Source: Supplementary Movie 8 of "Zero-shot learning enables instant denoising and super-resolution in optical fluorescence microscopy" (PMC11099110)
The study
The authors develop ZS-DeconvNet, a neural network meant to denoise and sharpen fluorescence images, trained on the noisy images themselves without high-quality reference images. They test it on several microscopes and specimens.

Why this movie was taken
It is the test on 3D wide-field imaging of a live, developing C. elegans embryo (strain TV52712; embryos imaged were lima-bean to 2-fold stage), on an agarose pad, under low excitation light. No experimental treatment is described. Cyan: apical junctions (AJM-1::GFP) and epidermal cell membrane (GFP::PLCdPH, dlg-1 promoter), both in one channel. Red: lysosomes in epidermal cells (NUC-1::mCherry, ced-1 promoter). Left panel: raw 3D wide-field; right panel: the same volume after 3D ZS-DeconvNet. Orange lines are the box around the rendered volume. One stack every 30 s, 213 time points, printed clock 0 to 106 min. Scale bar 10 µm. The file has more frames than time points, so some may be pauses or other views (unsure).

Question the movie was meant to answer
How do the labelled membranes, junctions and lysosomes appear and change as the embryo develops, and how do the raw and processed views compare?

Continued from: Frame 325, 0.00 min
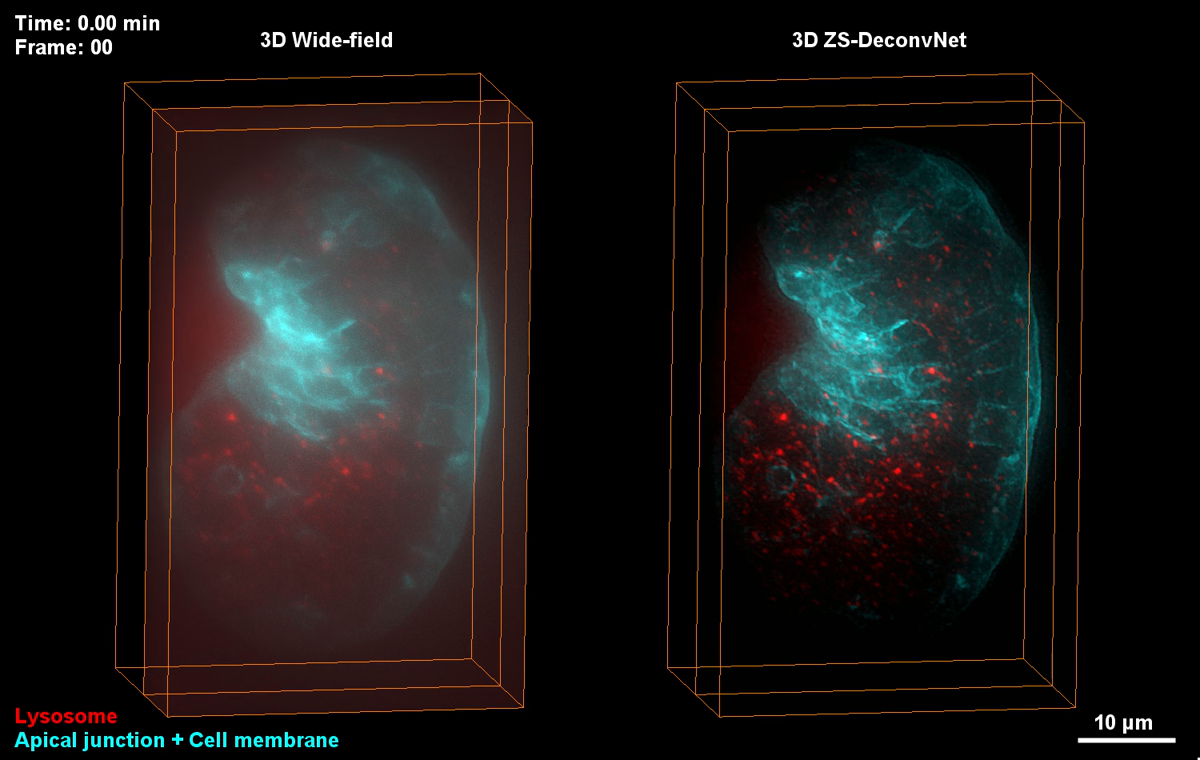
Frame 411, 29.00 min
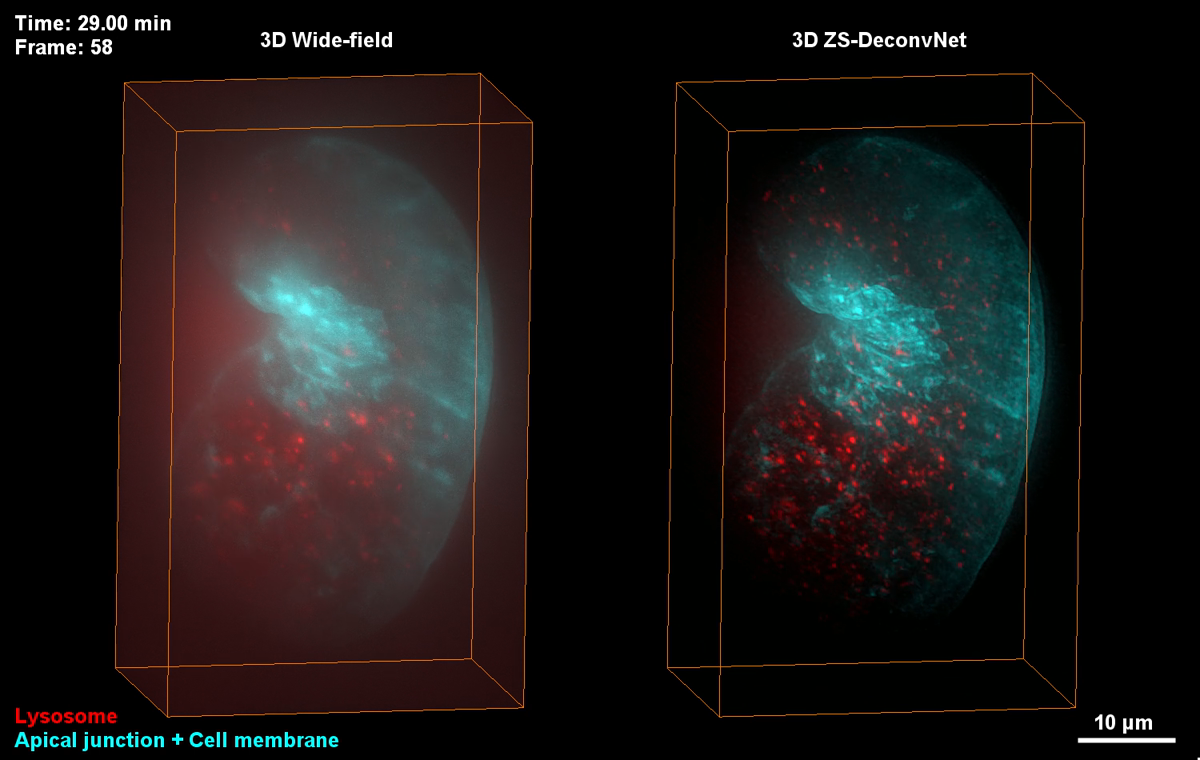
The embryo is now developing, and its epidermis is compacting around the ventral fold. Once the full volume returns, membrane and junction lines still splay from the fold toward the outer curve. They shorten or disappear between about 8 and 22 min, leaving a dense, rounded patch that changes little by 29 min. The larger lobe's wall beside the fold draws back by about 4 µm, and the cleft sharpens and deepens by roughly 2 µm. Actomyosin-driven cell shape change is a plausible cause at this speed, though slow rotation of the embryo could contribute. The outer contour hardly changes, but the eggshell limits it, so the deepening cleft is the better sign that the body is bending and may be starting to elongate.

A thin membrane-marked rim now curves clearly from the patch around the larger lobe, making epidermis more likely than the blur I allowed for; sealing remains unproven. The outer layer's spaced patches grow less distinct, but this cannot establish fusion.

The small membrane ring persists to 8 min, then loses its outline, compatible with corpse degradation or a cell leaving that position. The largest NUC-1 lysosomes in the larger lobe seem to spread over somewhat more area by 27-29 min without becoming brighter overall, which favours clustering or fusion over a rise in NUC-1.

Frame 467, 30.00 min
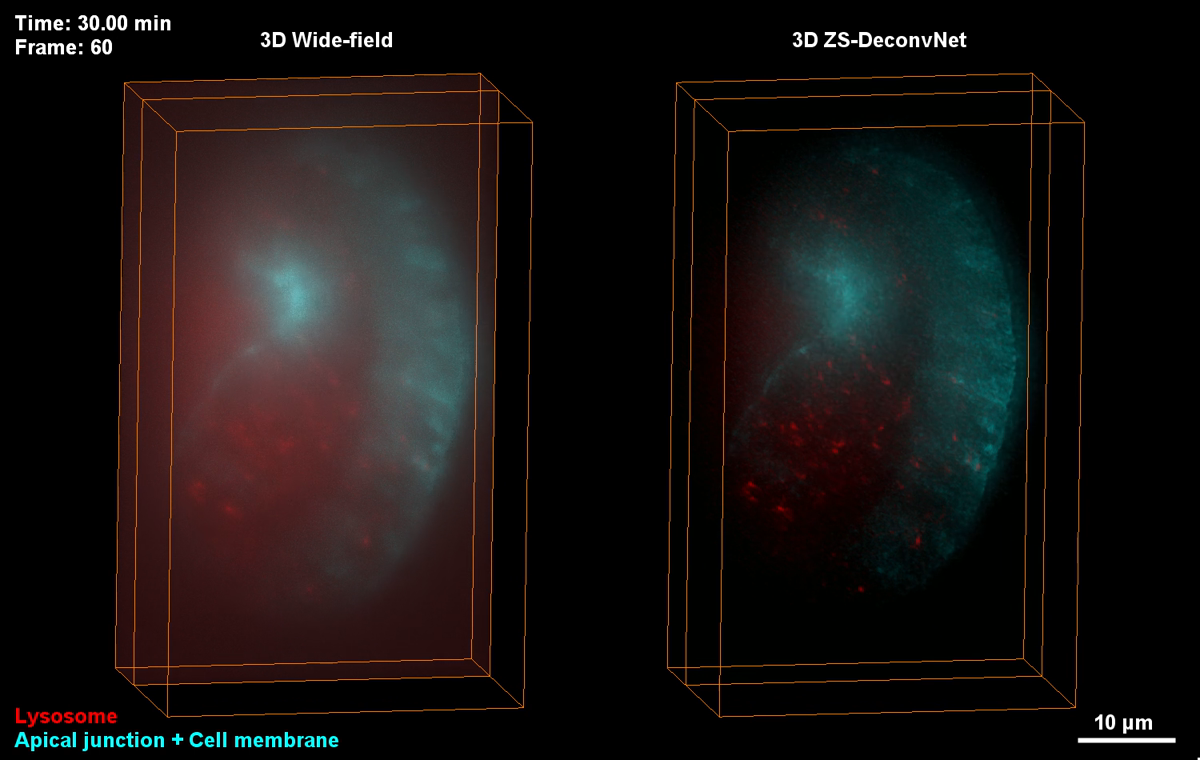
The embryo barely develops from 29 to 30 min. The clock then holds at 30.00 min while a cut strips away the near side, so most changes here are depth, not biology.

The compacted epidermis at the fold loses its ragged surface lines first, exposing rounded clusters of closely packed outlines on either side of the cleft. These narrow to the cleft's apex and then to haze. The patch is therefore a stack of folded epithelium, which fits cells gathering around a tightening bend.

The thin membrane rim around the larger lobe persists deep into the cut, so it is more likely a continuous sheet than a surface edge. Membrane fragments over that lobe disappear early and probably belong to superficial cells. Many NUC-1 lysosomes remain beneath them, again favouring internal cells, while a few lie within the outer epidermis.

The outer layer still carries spaced patches in both panels once overlying tissue is removed, so their earlier loss of distinctness probably came partly from overlap and does not point to fusion.

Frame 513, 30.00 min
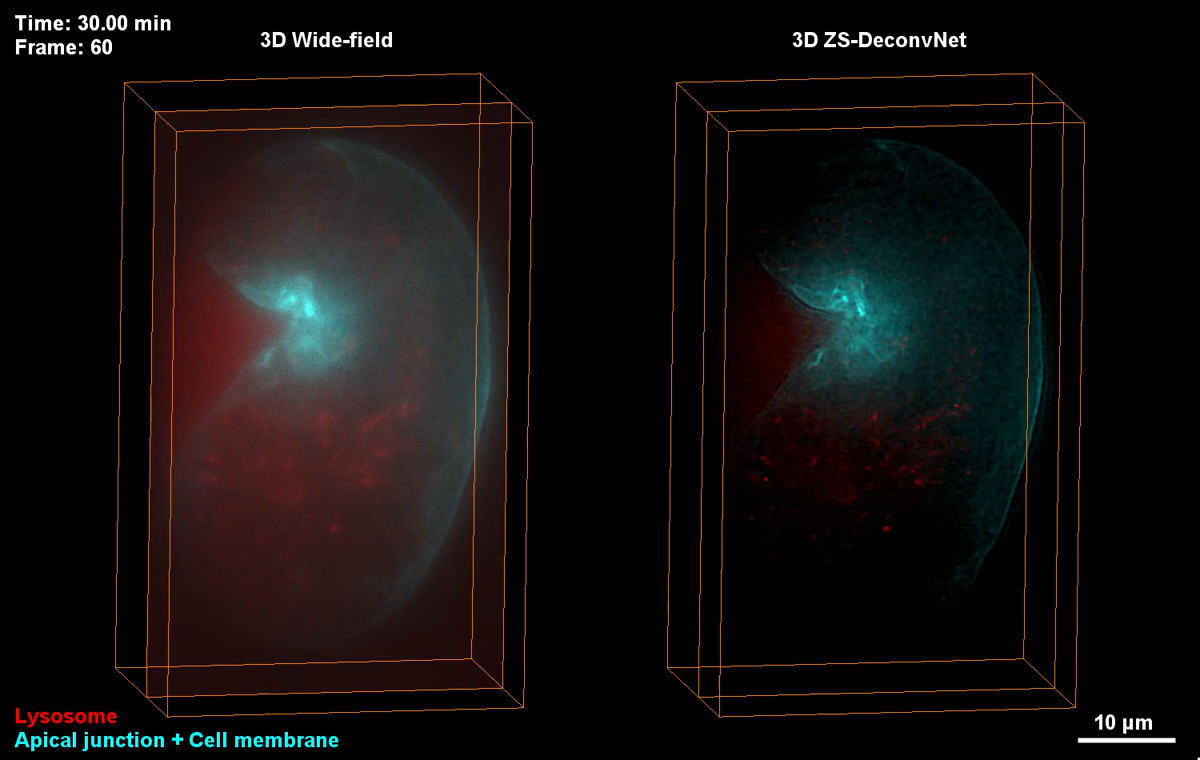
The embryo has not developed here: the clock stays at 30.00 min while the cut reaches haze on the far side, then restores tissue to about mid-depth.

As depth returns, the epidermis at the fold sharpens from a blurred patch into a V lining both cleft walls. A thin, curved outline follows the smaller lobe's wall, and bright spots sit at the apex. Similar spots were there at 0 min, so this may be a lasting site of crowded junctions or folded membrane, though marker aggregates remain possible.

The outer epidermis is broad and patchy on the far side but narrows to a smooth line by mid-depth. Borders reached about that depth at 0 min; their fading could reflect fusion or cell rearrangement, but the planes may not match.

The diffuse NUC-1::mCherry signal in the cleft stops sharply at the body wall in both panels. That favours secreted protein in the fluid around the embryo over the out-of-focus light I also allowed. Punctate lysosomes stay inside the larger lobe, away from the outer epidermis.

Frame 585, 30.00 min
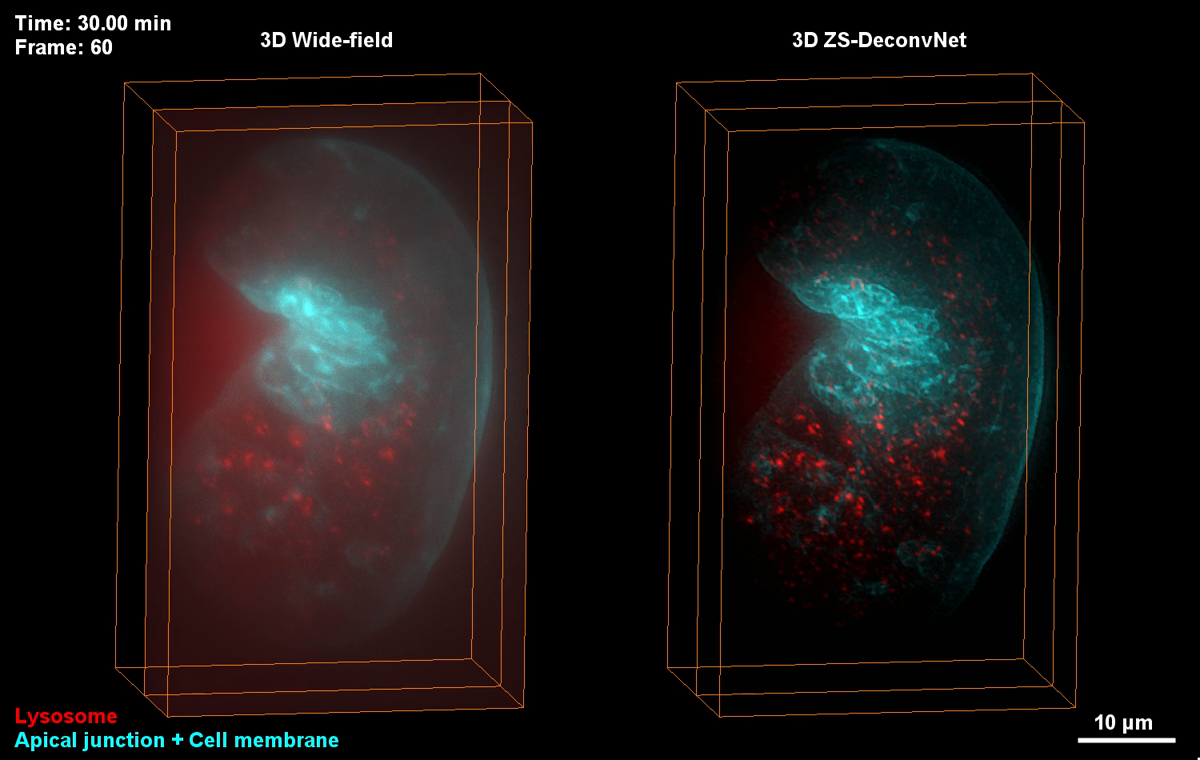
The embryo has not developed: the clock stays at 30.00 min while the cut passes to the near surface and then rebuilds the volume.

In a thin slice, the epidermis at the fold is a single file of about five rounded, closed cells, roughly 4-5 µm across, curving around the cleft. The compacted patch is therefore overlapping rows of intact cells. Nearer the surface their layer ends in a scalloped border toward the flank, probably junctions with weaker-labelled neighbours.

Near the outer curve, the authors' arrows mark the same places as at 0 min. A beaded line still runs along the body there, but nearly all the cross-borders that divided the strip into boxes are gone; one short remnant remains. I attributed lost borders mostly to overlap; in thin planes, losing cross-borders while the long boundary persists looks like dorsal cells fusing, and the movie's own title names hypodermal cell fusion. In other work, dorsal hyp7 cells lose their borders between the comma and two-fold stages (PMC5612239). A small mismatch in depth could still exaggerate the loss.

Two rounded NUC-1 bodies about 2 µm wide lie at the larger lobe's cleft-facing edge, larger than the puncta: possibly phagolysosomes digesting corpses.

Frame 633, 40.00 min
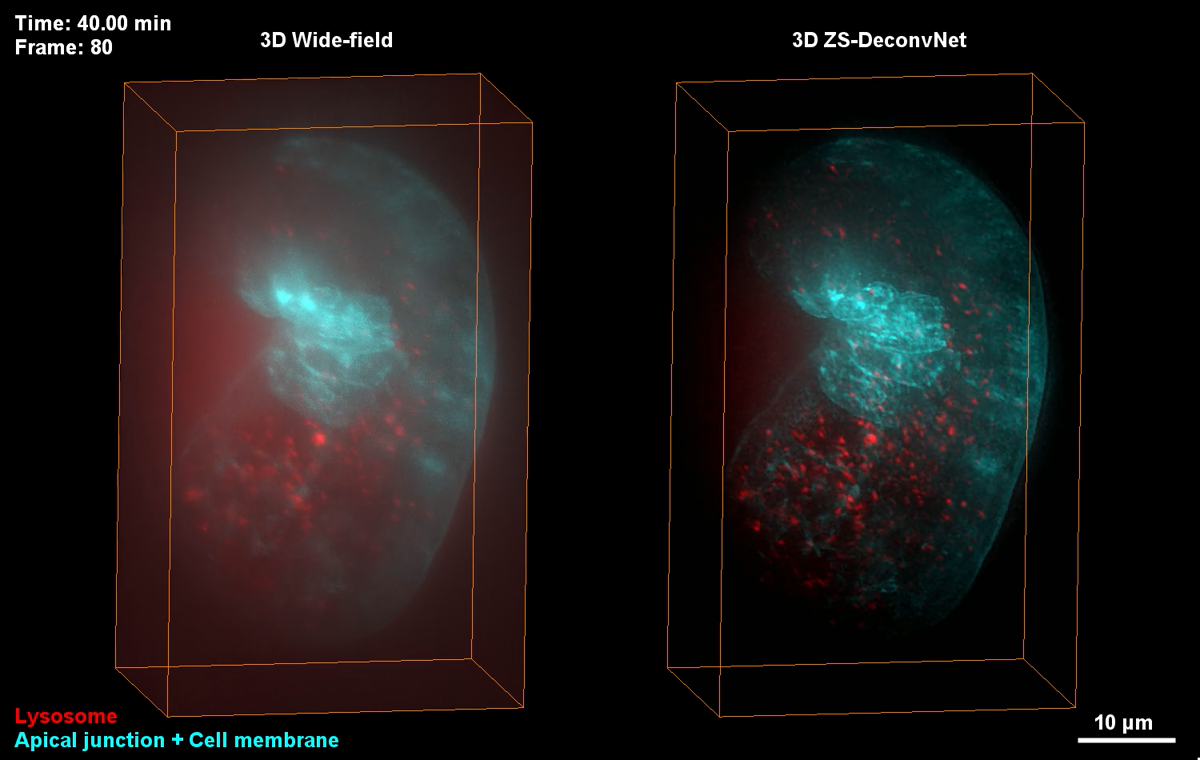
The embryo keeps its epidermis tightly gathered at the fold from 30 to 40 min and holds its posture. Its outer contour does not lengthen, though the eggshell would hide modest elongation. The clock first holds at 30.00 min while depth is restored, and blurred transverse patches along the outer flank return in both panels. They therefore belong to far-side epidermis, perhaps lateral cells, rather than new growth.

Once time resumes, the fold epidermis stays in two tiers. Between about 32 and 35 min the diffuse NUC-1::mCherry in the cleft brightens by up to about 80% in the processed view and the epidermal rim around the larger lobe sharpens, but the raw signal rises by only about 5%. This is therefore not a burst of secretion; a small depth shift or the processing is likelier. Cells along the smaller lobe's wall stand out as rounded, closed outlines at 36 min, then blur again by 40 min, another reversal that argues against lasting remodelling.

NUC-1 lysosomes in the larger lobe change arrangement, and one large, bright body stands out near the fold by 38-40 min. Lysosome fusion or phagolysosome maturation could produce it, but a similar body was nearby at 30 min, so the organelle's history remains uncertain.

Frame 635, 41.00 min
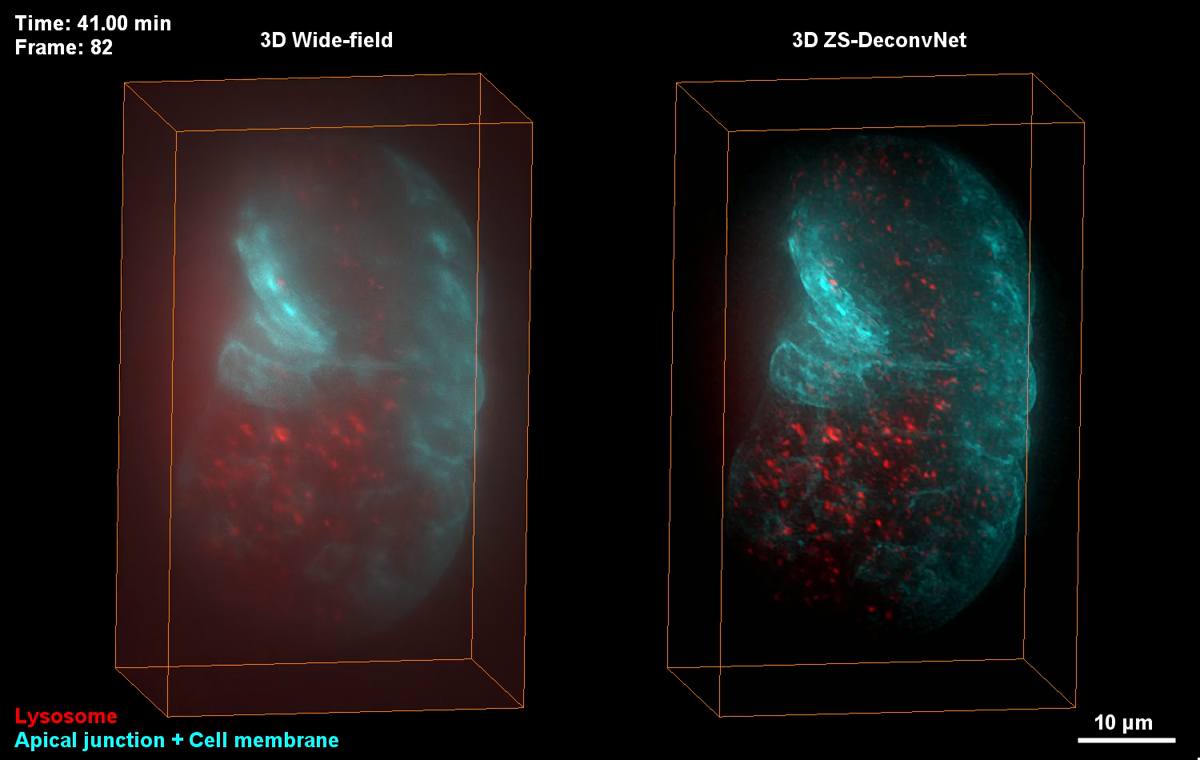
The embryo moves abruptly for the first time. After ten minutes of little change, its epidermis shifts by several micrometres within one minute while the view stays fixed. The two-tiered patch at the fold becomes a slanting band beside a smooth-edged lobe that protrudes toward the cleft's mouth, and a thin membrane or junction line now runs from the fold across the flank. The outer epidermis turns patchy, with small bulges along its edge.

Junctions, membranes and NUC-1 lysosomes are displaced together, which fits the body rolling or bending inside the eggshell better than cells rearranging. In other work, body-wall muscle begins twitching at about the 1.5-fold stage, so a first contraction is my best guess; passive slippage is possible. If it is a twitch, the embryo has passed comma stage, and elongation hidden in depth is something I underestimated.

NUC-1 bodies near the fold remain large, so the new lysosome pattern probably reflects repositioning rather than fusion.

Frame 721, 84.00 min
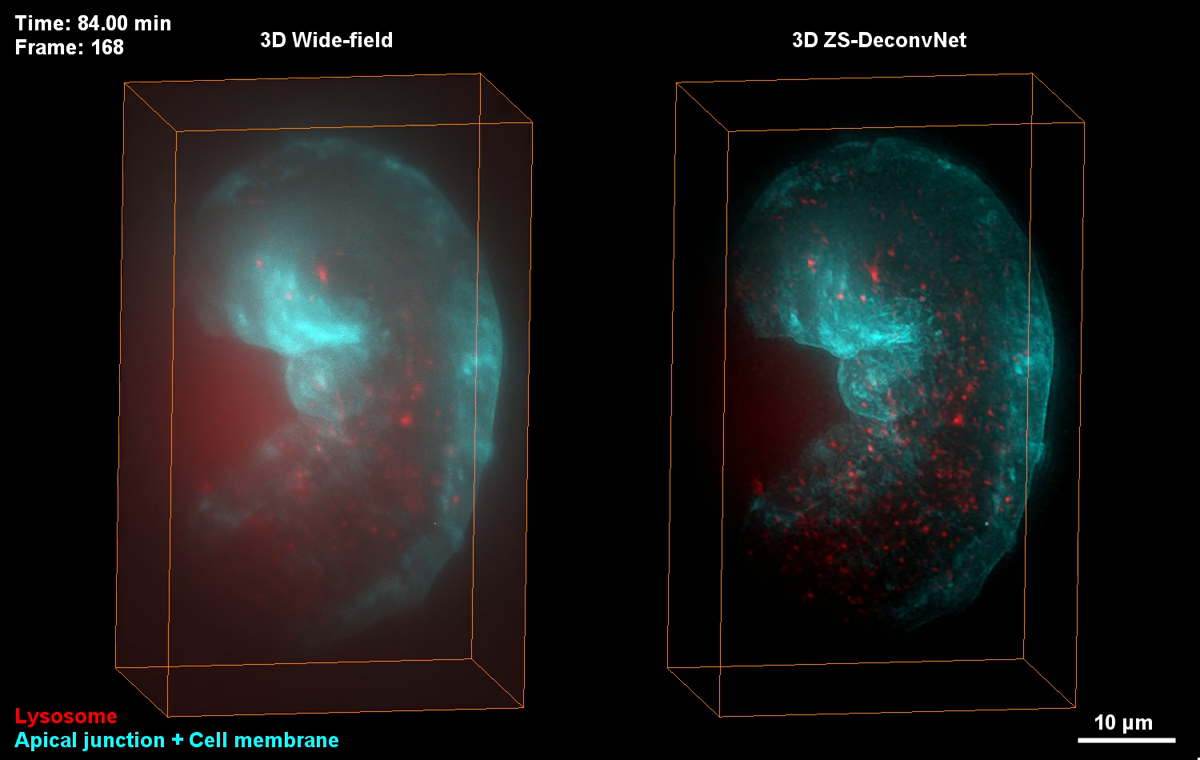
The embryo begins moving repeatedly, and its body bends more deeply. The 41 min shift reverses within one minute: by 42 min the epidermis at the fold is almost back in its earlier shape, and a smaller out-and-back shift follows at 44 min. Passive slippage would hardly return so exactly, so muscle contraction is now much the better explanation, though no muscle marker shows it. In other work, muscle adds contractions and rotations to elongation from about the 1.7-1.8-fold stage (PMC11189629).

Beneath this movement, the ventral cleft deepens and opens steadily, mostly between about 56 and 77 min. The smooth-edged epidermal lobe rounds up in the bend, the larger lobe's near wall recedes further, and the smaller lobe's tip reaches farther over the cleft. The body thins at the bend by about 2 µm, to roughly 22 µm. Because the eggshell limits the outer contour, this folding is how actomyosin-driven elongation would appear, although rolling may contribute.

The outer epidermis near the bend forms two rounded bulges at 74, 77 and 81 min but is smooth at 78 and 82 min. Bulges that return at the same places fit a pliable sheet buckling as the body contracts.

NUC-1 lysosomes in the larger lobe become fewer and dimmer in view and spread along the flank, through repositioning, bleaching or turnover. Diffuse NUC-1::mCherry fills the enlarged cleft up to its walls, strengthening the case for secreted protein in the surrounding fluid.

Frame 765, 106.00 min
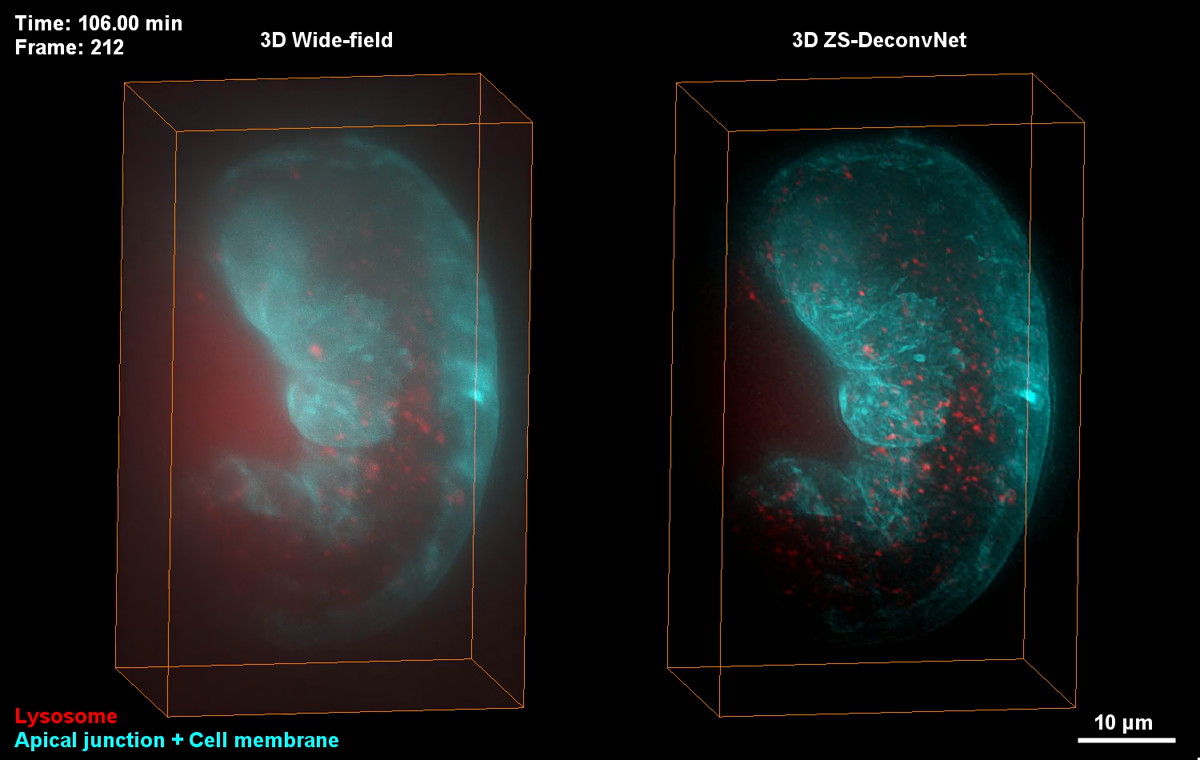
The embryo now moves in bouts, switching between two postures rather than settling into a new one. Up to about 92 min the shape is fairly steady; then it alternates every one to three minutes. In one posture the smaller lobe's wall forms a smooth slope and the rounded lobe at the bend is broad (94, 100, 103 and 106 min). In the other the fold is pinched and that lobe narrows to about 6 µm (98-99, 102 and 104 min). The steep slope and the roughly 11 µm lobe at 106 min are therefore one phase of a repeated movement, not a final change of form. Fast reversals of every label together fit muscle contractions that bend or roll the body inside the eggshell; cell rearrangement would not reverse so quickly. The body stays about 22 µm thick at the bend, and the shell-limited contour cannot show whether elongation continues.

The outer epidermis opposite the bend bulges at 95 and 98 min and is smooth at 96 min, at the sites that buckled earlier. A compact bright patch stays there through both postures to 106 min, so junctions, folded membrane or marker have probably accumulated locally.

NUC-1 lysosomes remain numerous beside the rounded lobe, moving with the tissue. Their brightness and that of the cleft fluid are lower than early in the recording, while the membrane and junction signal has risen since 35 min. Gradual mCherry bleaching would fit the dimming, with continued GFP marker production offsetting any loss in the other channel.

